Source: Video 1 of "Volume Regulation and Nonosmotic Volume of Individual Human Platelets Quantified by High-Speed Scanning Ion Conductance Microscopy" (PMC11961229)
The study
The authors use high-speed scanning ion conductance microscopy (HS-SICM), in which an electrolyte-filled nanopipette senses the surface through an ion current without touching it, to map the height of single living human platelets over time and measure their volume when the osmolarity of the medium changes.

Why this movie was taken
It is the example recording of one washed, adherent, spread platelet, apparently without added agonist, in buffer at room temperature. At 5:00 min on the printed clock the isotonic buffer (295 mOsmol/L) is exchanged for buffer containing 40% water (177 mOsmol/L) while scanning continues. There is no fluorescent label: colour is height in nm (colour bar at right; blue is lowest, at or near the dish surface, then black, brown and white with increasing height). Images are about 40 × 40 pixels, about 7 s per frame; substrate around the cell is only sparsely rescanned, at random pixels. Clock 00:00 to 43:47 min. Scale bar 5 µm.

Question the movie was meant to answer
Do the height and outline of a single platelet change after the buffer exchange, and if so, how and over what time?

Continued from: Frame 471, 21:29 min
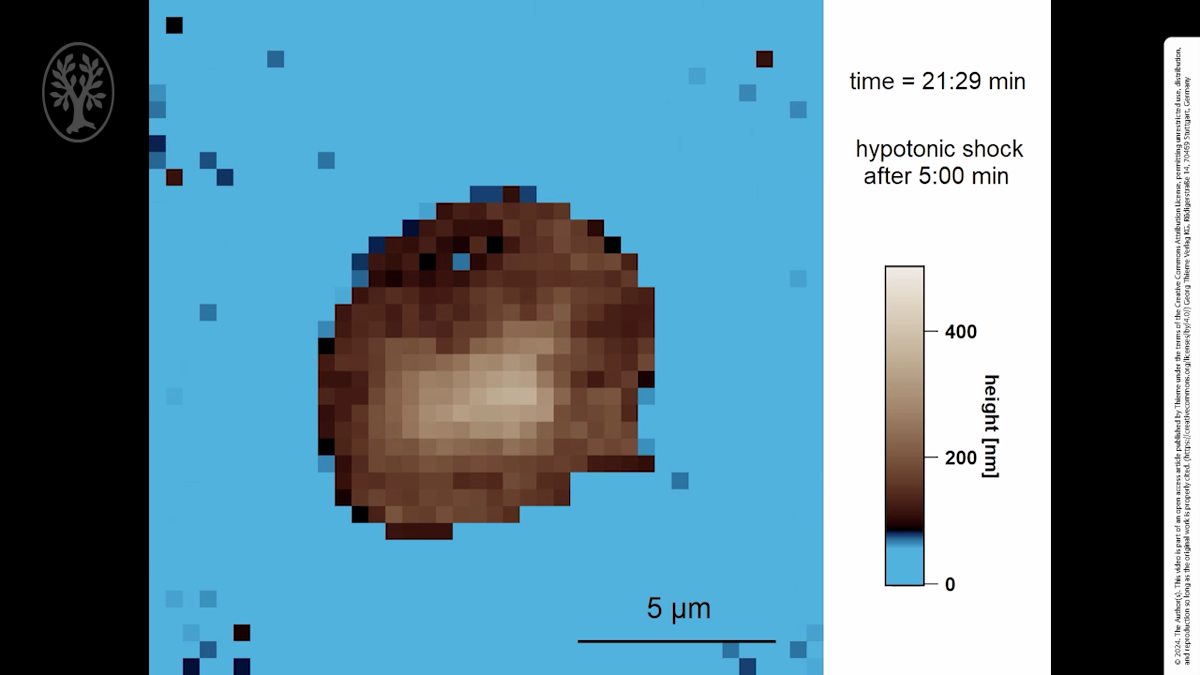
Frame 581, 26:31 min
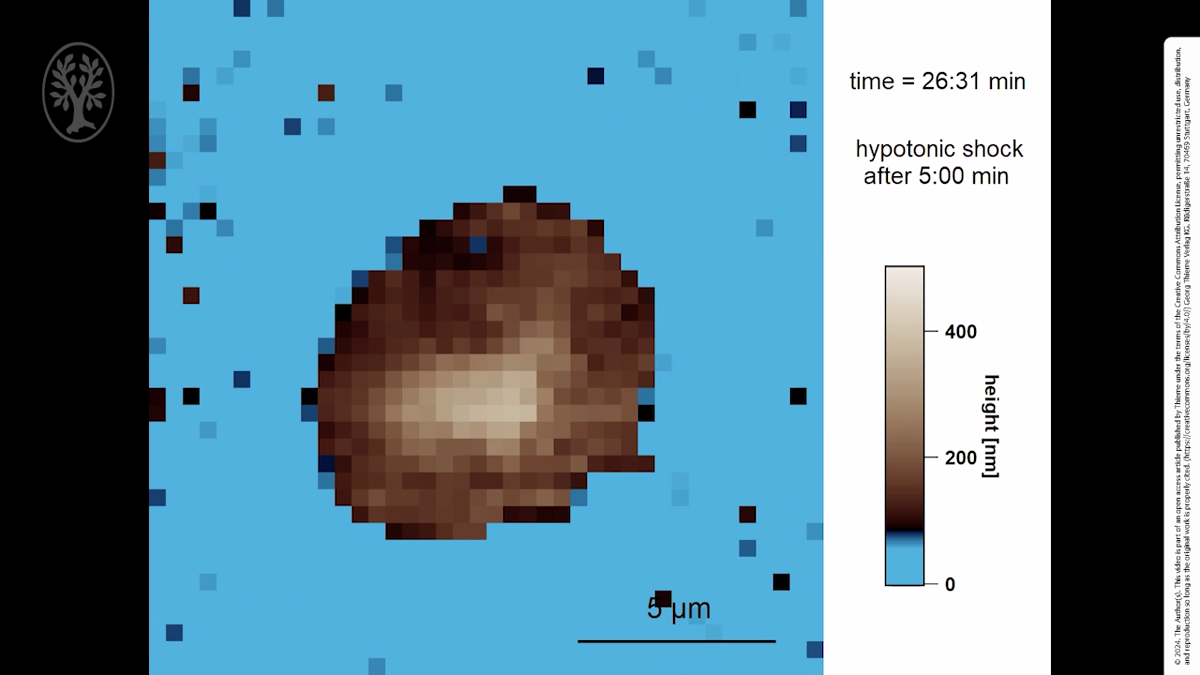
The platelet continues its slow decline, losing another 4-5% and reaching about 13% below its volume before the exchange, more than 21 minutes into the still dilute bath. The summit stays near 350-370 nm, while most of the sheet thins by 10-20 nm, including the patch that had just filled. Solute and water are therefore probably still leaving slowly, mainly from the lamella, and there is no sign of renewed swelling.

The band near the margin away from the notch is now the thinnest part of the cell, about 90-115 nm. Readings below 75 nm appear in about a third of scans, usually singly and at sites that shift by up to 1 µm. They do not recur from one scan to the next more often than chance, so they are best read as scatter on a very thin sheet, not as a pit, a canalicular opening or a gap.

The margin beside this band draws in by up to about 0.4 µm while the notch begins to fill, so the footprint changes little in area but is being reshaped locally. The notch's thin lip persists, and most adhesions still hold.

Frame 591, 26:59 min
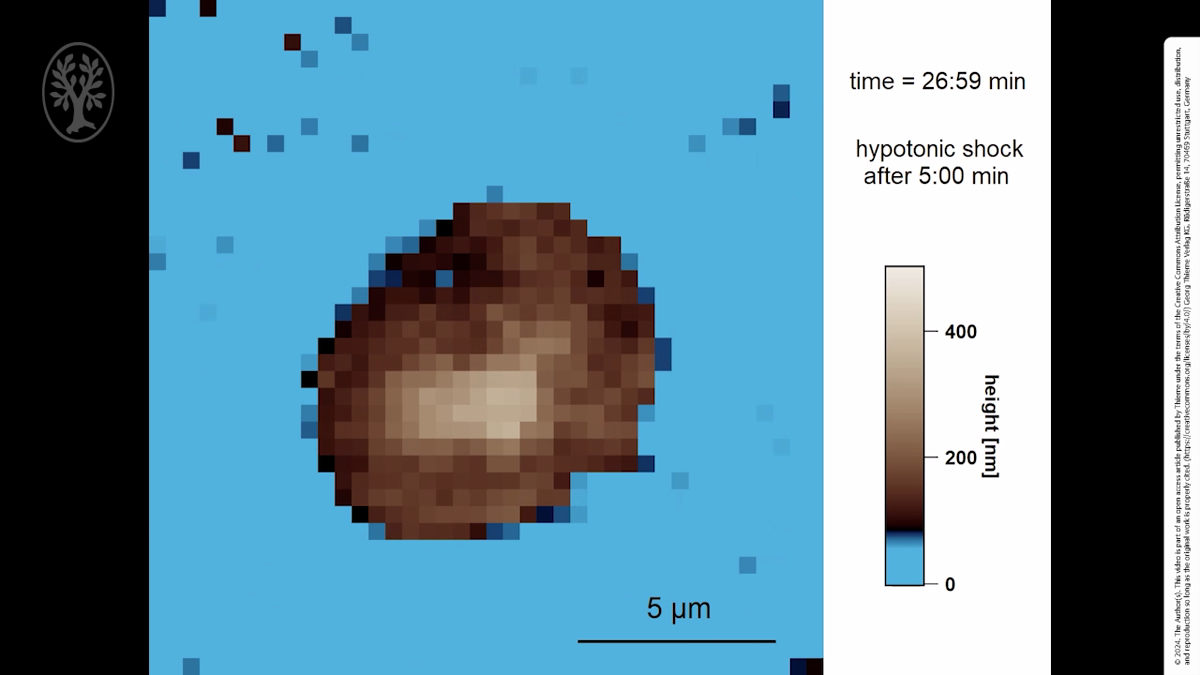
The platelet shows no further measurable change over these 28 s in the still dilute bath. The mound's summit stays near 340-370 nm, and total volume varies no more than between successive scans, so there is neither renewed swelling nor a step in the slow decline.

The thin band away from the notch remains about 90-115 nm high. Its lowest reading shifts by 0.8-0.9 µm by 26:38, is missing at 26:52, and reappears at 26:59 somewhere else. A stable canalicular opening or gap should stay put and be seen in every scan. More likely the lamella is simply so thin here that measurement scatter or small membrane movements push single readings below about 70 nm.

The lip beside the notch dims only in the last scan, and the rest of the margin flickers by about 0.4 µm, so this is not evidence of retraction.

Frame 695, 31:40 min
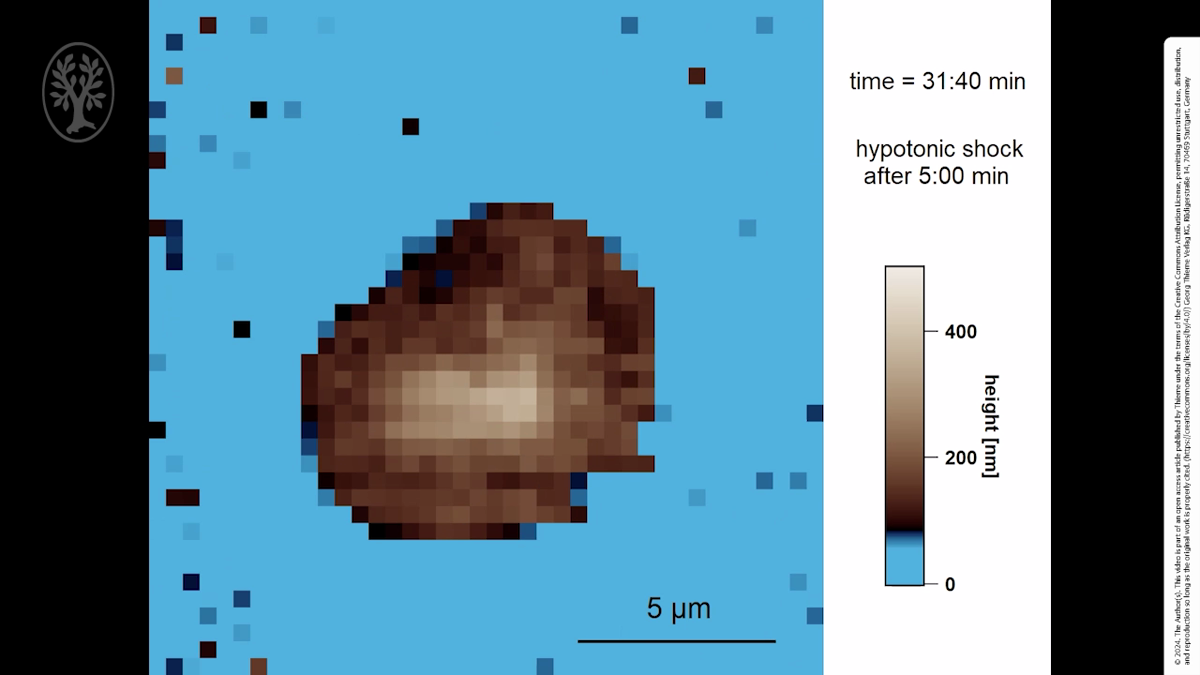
The platelet's slow loss of volume levels off: nearly 27 minutes into the dilute bath it sits about 14% below its volume before the exchange, after losing only about another 1%. The mound stays near 340-370 nm. Efflux and whatever uptake opposes it are now probably close to balance.

The lamella is meanwhile reshaped at its edges. The margin at the ridge end farthest from the notch advances by about 0.4 µm, mostly between 26 and 30 min, and then keeps that gain. The whole cell does not drift in that direction, so this is probably genuine protrusion, driven by actin assembly. The margin beside the thinnest band ends up to 0.4 µm farther in, probably slight retraction, and the notch is partly filled.

The thin band itself settles at about 95-100 nm. Low readings come and go, two adjoining ones falling to about 60 nm at 29:16, but none lasts into the next scan. They are no wider scattered than readings elsewhere on the cell, so they do not establish that holes open and close. The lip beside the notch persists.

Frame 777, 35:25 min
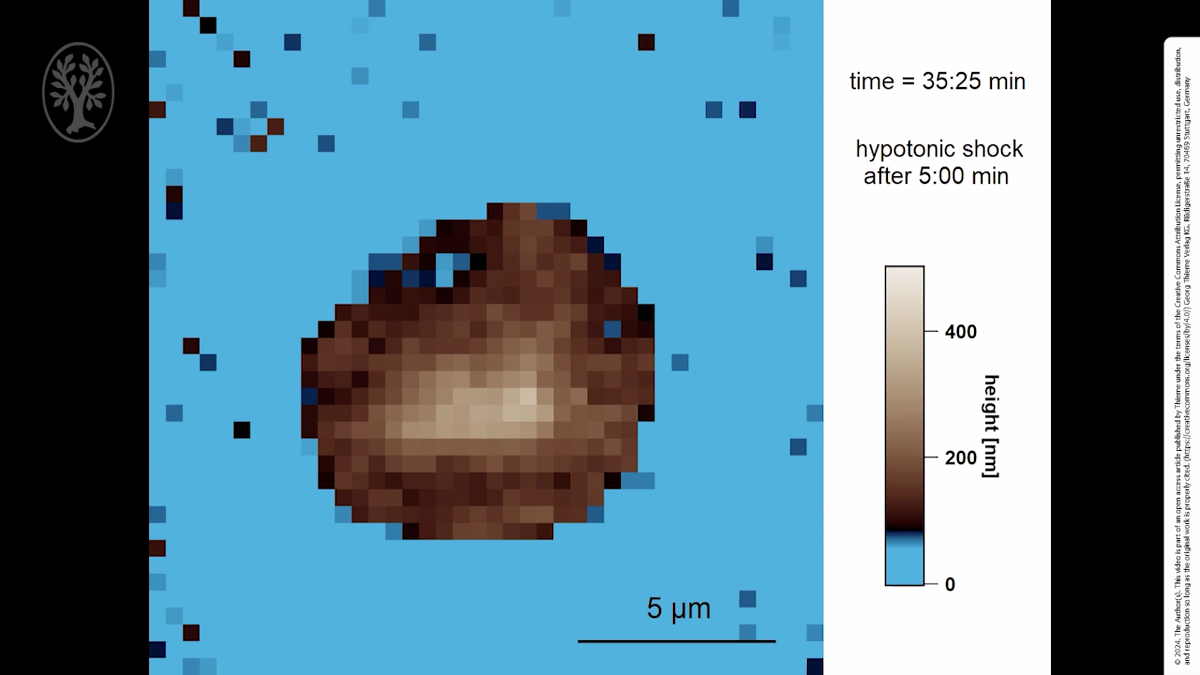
The platelet holds its volume about 14% below the starting value, with the mound near 340-370 nm, while its edge is being remodelled. The notch, long stable, becomes shallower: lamella fills in along it by about 0.4 µm, while its lip shortens from about 33:36 and leaves only a trace. The footprint grows by about 2% with no change in volume, which fits slow actin-driven protrusion of a thin lamella. Protrusion and retraction side by side show that not all of the outline is fixed, although most adhesions still hold.

The thinnest lamella, away from the notch, stays at about 95-100 nm on average. Near-dish readings appear in it at 32:48 and 34:44 and in neighbouring spots at 35:25, and in between the sheet reads continuous. They neither grow steadily nor stay in place, and they occur about as often as expected from the scatter between scans. A brief gap cannot be excluded, but a real opening lasting tens of seconds should be seen at one site in several consecutive scans. The sheet is better described as persistently thin, probably with little between its two membranes beyond sparse actin.

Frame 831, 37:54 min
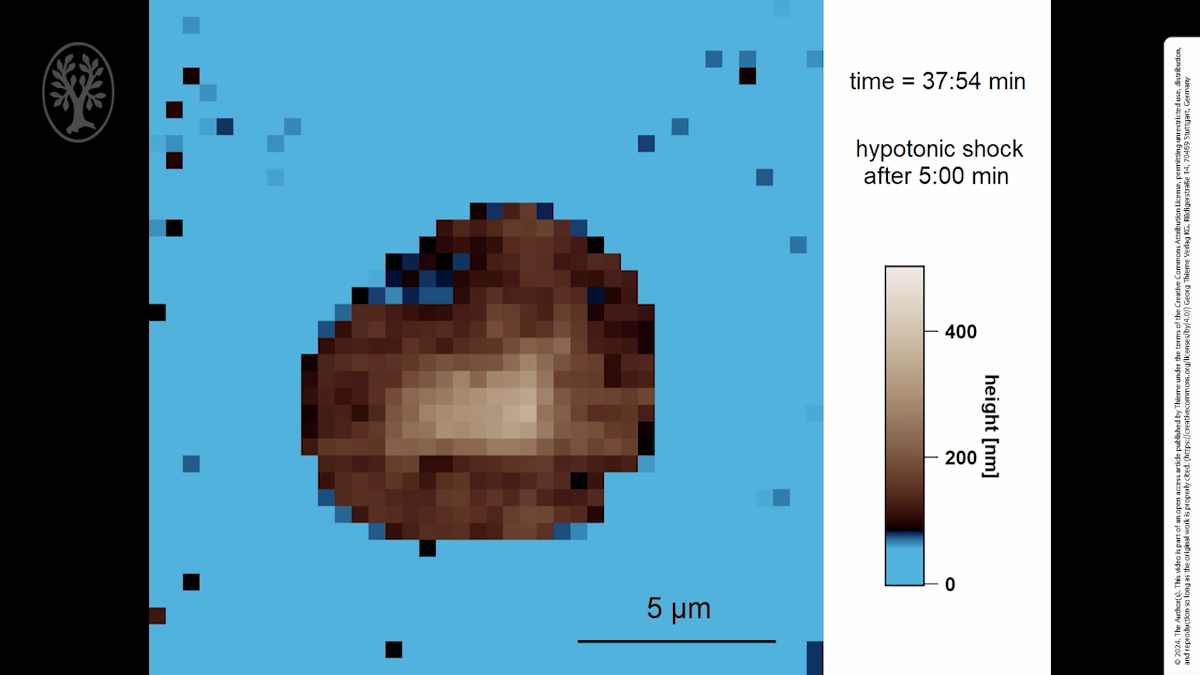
The platelet holds its volume about 14-15% below the starting value, with the mound near 340-370 nm, and its thin lamella away from the notch shows no net change, averaging about 95-100 nm. Low readings fill in at 35:45, return in shifting places at 36:12 and 36:39, spread at 36:59 and thin out again. By 37:54 low lamella reaches the margin, mostly at 50-80 nm. The region's average height shows no slow swings, as opening and refilling over several scans would produce. The readings are therefore mostly scatter around a very thin sheet; rapid membrane movement between scans could contribute. The outer rim largely holds, so some edge adhesions probably remain.

On the mound's flank, a shallow dip recurs at nearly the same place in several scans but is absent from others, so a canalicular opening is only a guess. The lip beside the notch stays short, and the filled-in notch keeps its new lamella, so the local protrusion there is lasting.

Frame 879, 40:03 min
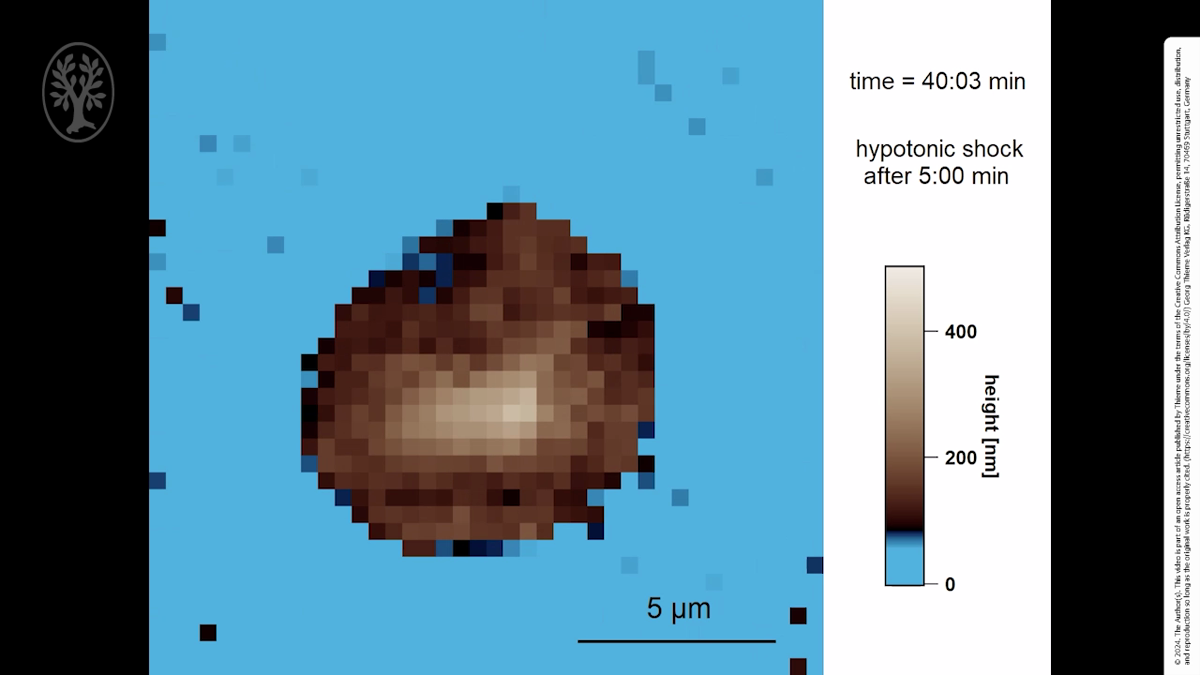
The platelet keeps its lowered volume, about 15% below the starting value, 35 minutes into the dilute bath, with its mound near 340-370 nm. Its thin lamella away from the notch still averages about 95-100 nm. Low readings reach dish level at 38:14 and 38:55, while the sheet reads continuous at 39:42 and thins again next to the margin at 40:03. Each lasts about a scan and the sites shift, so this is no clear cycle of gaps opening and resealing. Neither mound nor total volume drops at those moments, so there is no sign of cytoplasm leaking.

The mound-side edge gains a partial rim from 38:55, recurring at 39:42 and 40:03. The mound moves the same way, so this is mainly drift of the whole cell, not protrusion. The lamella that filled the notch and the advanced edge at the ridge's far end both persist. Beside the notch, the shortened lip returns only as scattered low readings.

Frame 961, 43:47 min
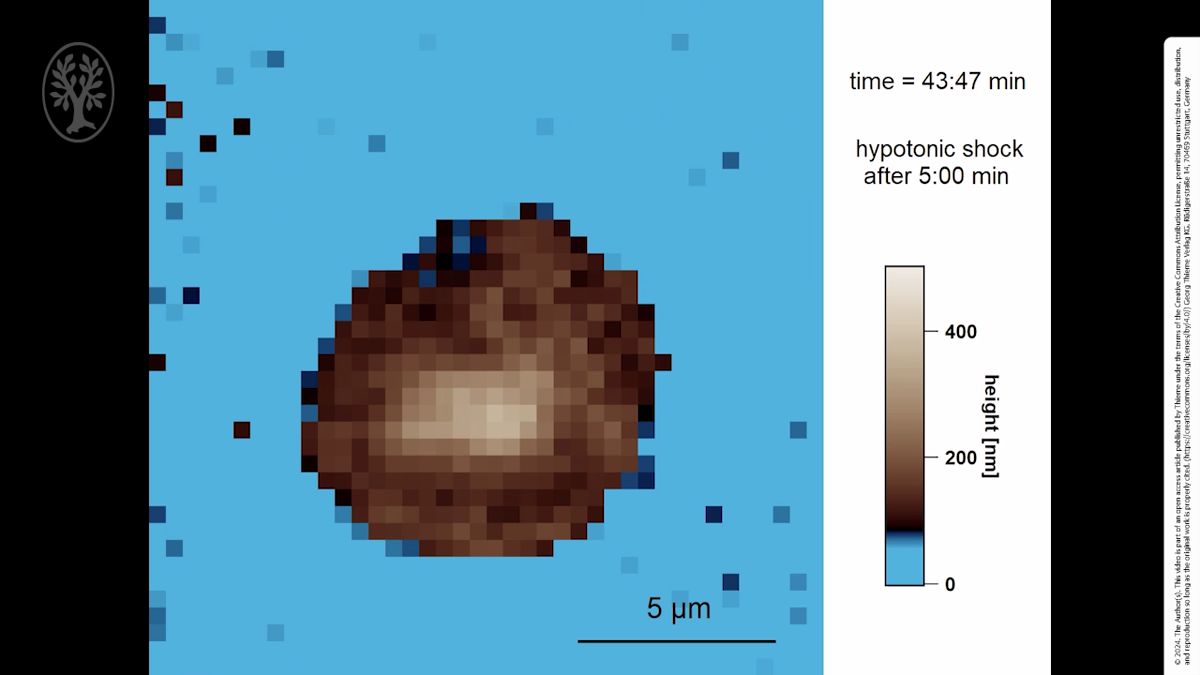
The platelet ends the recording with its volume steady at about 15% below the starting value, nearly 39 minutes into the dilute bath. Its mound holds at about 340-370 nm, so no second swelling has begun. It probably retains the solute loss that offset, and slightly overshot, the dilution, though height cannot show the ions.

The thin lamella away from the notch stays near 95-100 nm, with dish-level readings at 40:37 and 41:58, few at 42:25 and more near the margin at 43:47. Single low readings also appear across the thicker lamella at 41:10 and 41:58. None persists, so scatter on a thin sheet explains them at least as well as local instability.

The notch lip re-extends at about 100 nm at 42:25 and 43:06, then sinks again, so that narrow process is still mobile. The new rim on the mound side mostly follows drift of the whole cell, but the filled notch and the advanced edge at the ridge's far end are genuine gains. They leave the footprint about 4-5% larger than at 31 min. The cell answered the shock itself almost entirely through height; the spreading came much later.

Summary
A spread platelet is a thin, adherent sheet with a thicker, probably organelle-rich mound. Water crosses its membrane along osmotic gradients, while the cortex and adhesions shape where the cell swells. In isotonic buffer, the mound settled from about 420 to 370-400 nm and the footprint grew about 3%, but volume stayed at about 11.4 µm³, so contents moved and water was not lost.

After dilution at 5:00, the platelet thickened by 05:10, and by 05:17 its volume was at least 1.5 times baseline, with the ridge off the 500 nm scale. That is close to ideal osmotic swelling. Volume then fell, half the gain going in about a minute, and matched baseline by about 10:30 although the bath stayed dilute. This fits regulatory volume decrease, in which vertebrate cells lose K⁺, Cl⁻ and organic solutes and water follows [PMC9399500]; the movie does not show the solutes.

Volume kept falling slowly, to about 14% below baseline by 31 min, mostly as the lamella thinned, then held. From about 26 min parts of the edge also remodelled.

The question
Height changes clearly: it rises within about 10 s (05:10), peaks at 17-25 s (from 05:17), has partly fallen by 53 s (05:53), is at baseline by 5.5 min (10:31), and then undershoots slowly. The outline barely responds: through swelling and recovery the area changes by about 4% or less and the margin by about 0.4 µm, once drift of the whole cell is allowed for. From about 26 min the notch fills and one edge advances, adding 4-5% to the area; this is too delayed to assign to the shock.

The movie answers clearly for this cell, but only partly for platelets generally. It has no matched isotonic recording, although other work found unstimulated platelets steady once spread [PMC5500533]. The scale saturates at the peak, so peak volume is a minimum. Two platelets given 80% water in the same study stay far taller than at the start to the end of their recordings, so return to baseline is not a by-product of exchanging buffer. The ion pathway is untested.

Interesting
1. Swelling is uneven. The ridge end farthest from the notch inflates most at 05:17 and drains by 05:53, while the trough lags. Cortex or adhesions may set local compliance. The pattern is convincing, the cause uncertain. Map stiffness before the shock, label actin and granules, and repeat with latrunculin.

2. Volume recovery overshoots. Between 10:31 and 31:40 the cell loses a further 14% or so, and its thinnest lamella falls from about 135 to 95-100 nm, then stays there. Solute efflux may switch off slowly. The decline is clear, its cause is not, and slow height drift needs excluding. Low spots in that lamella come and go like measurement scatter, so holes are not established. Run a 40-min isotonic control, block LRRC8 channels, and image the thin sheet with finer sampling.

3. A knob rises beside the notch at 06:47, peaks near 460 nm at 07:14 and flattens by 08:35, during volume loss. It persists over several scans, so it is real. It could be a bleb or ruffle, or less likely an attached vesicle; one event cannot decide. Count such knobs across cells, image membrane and actin together, and inhibit myosin II.

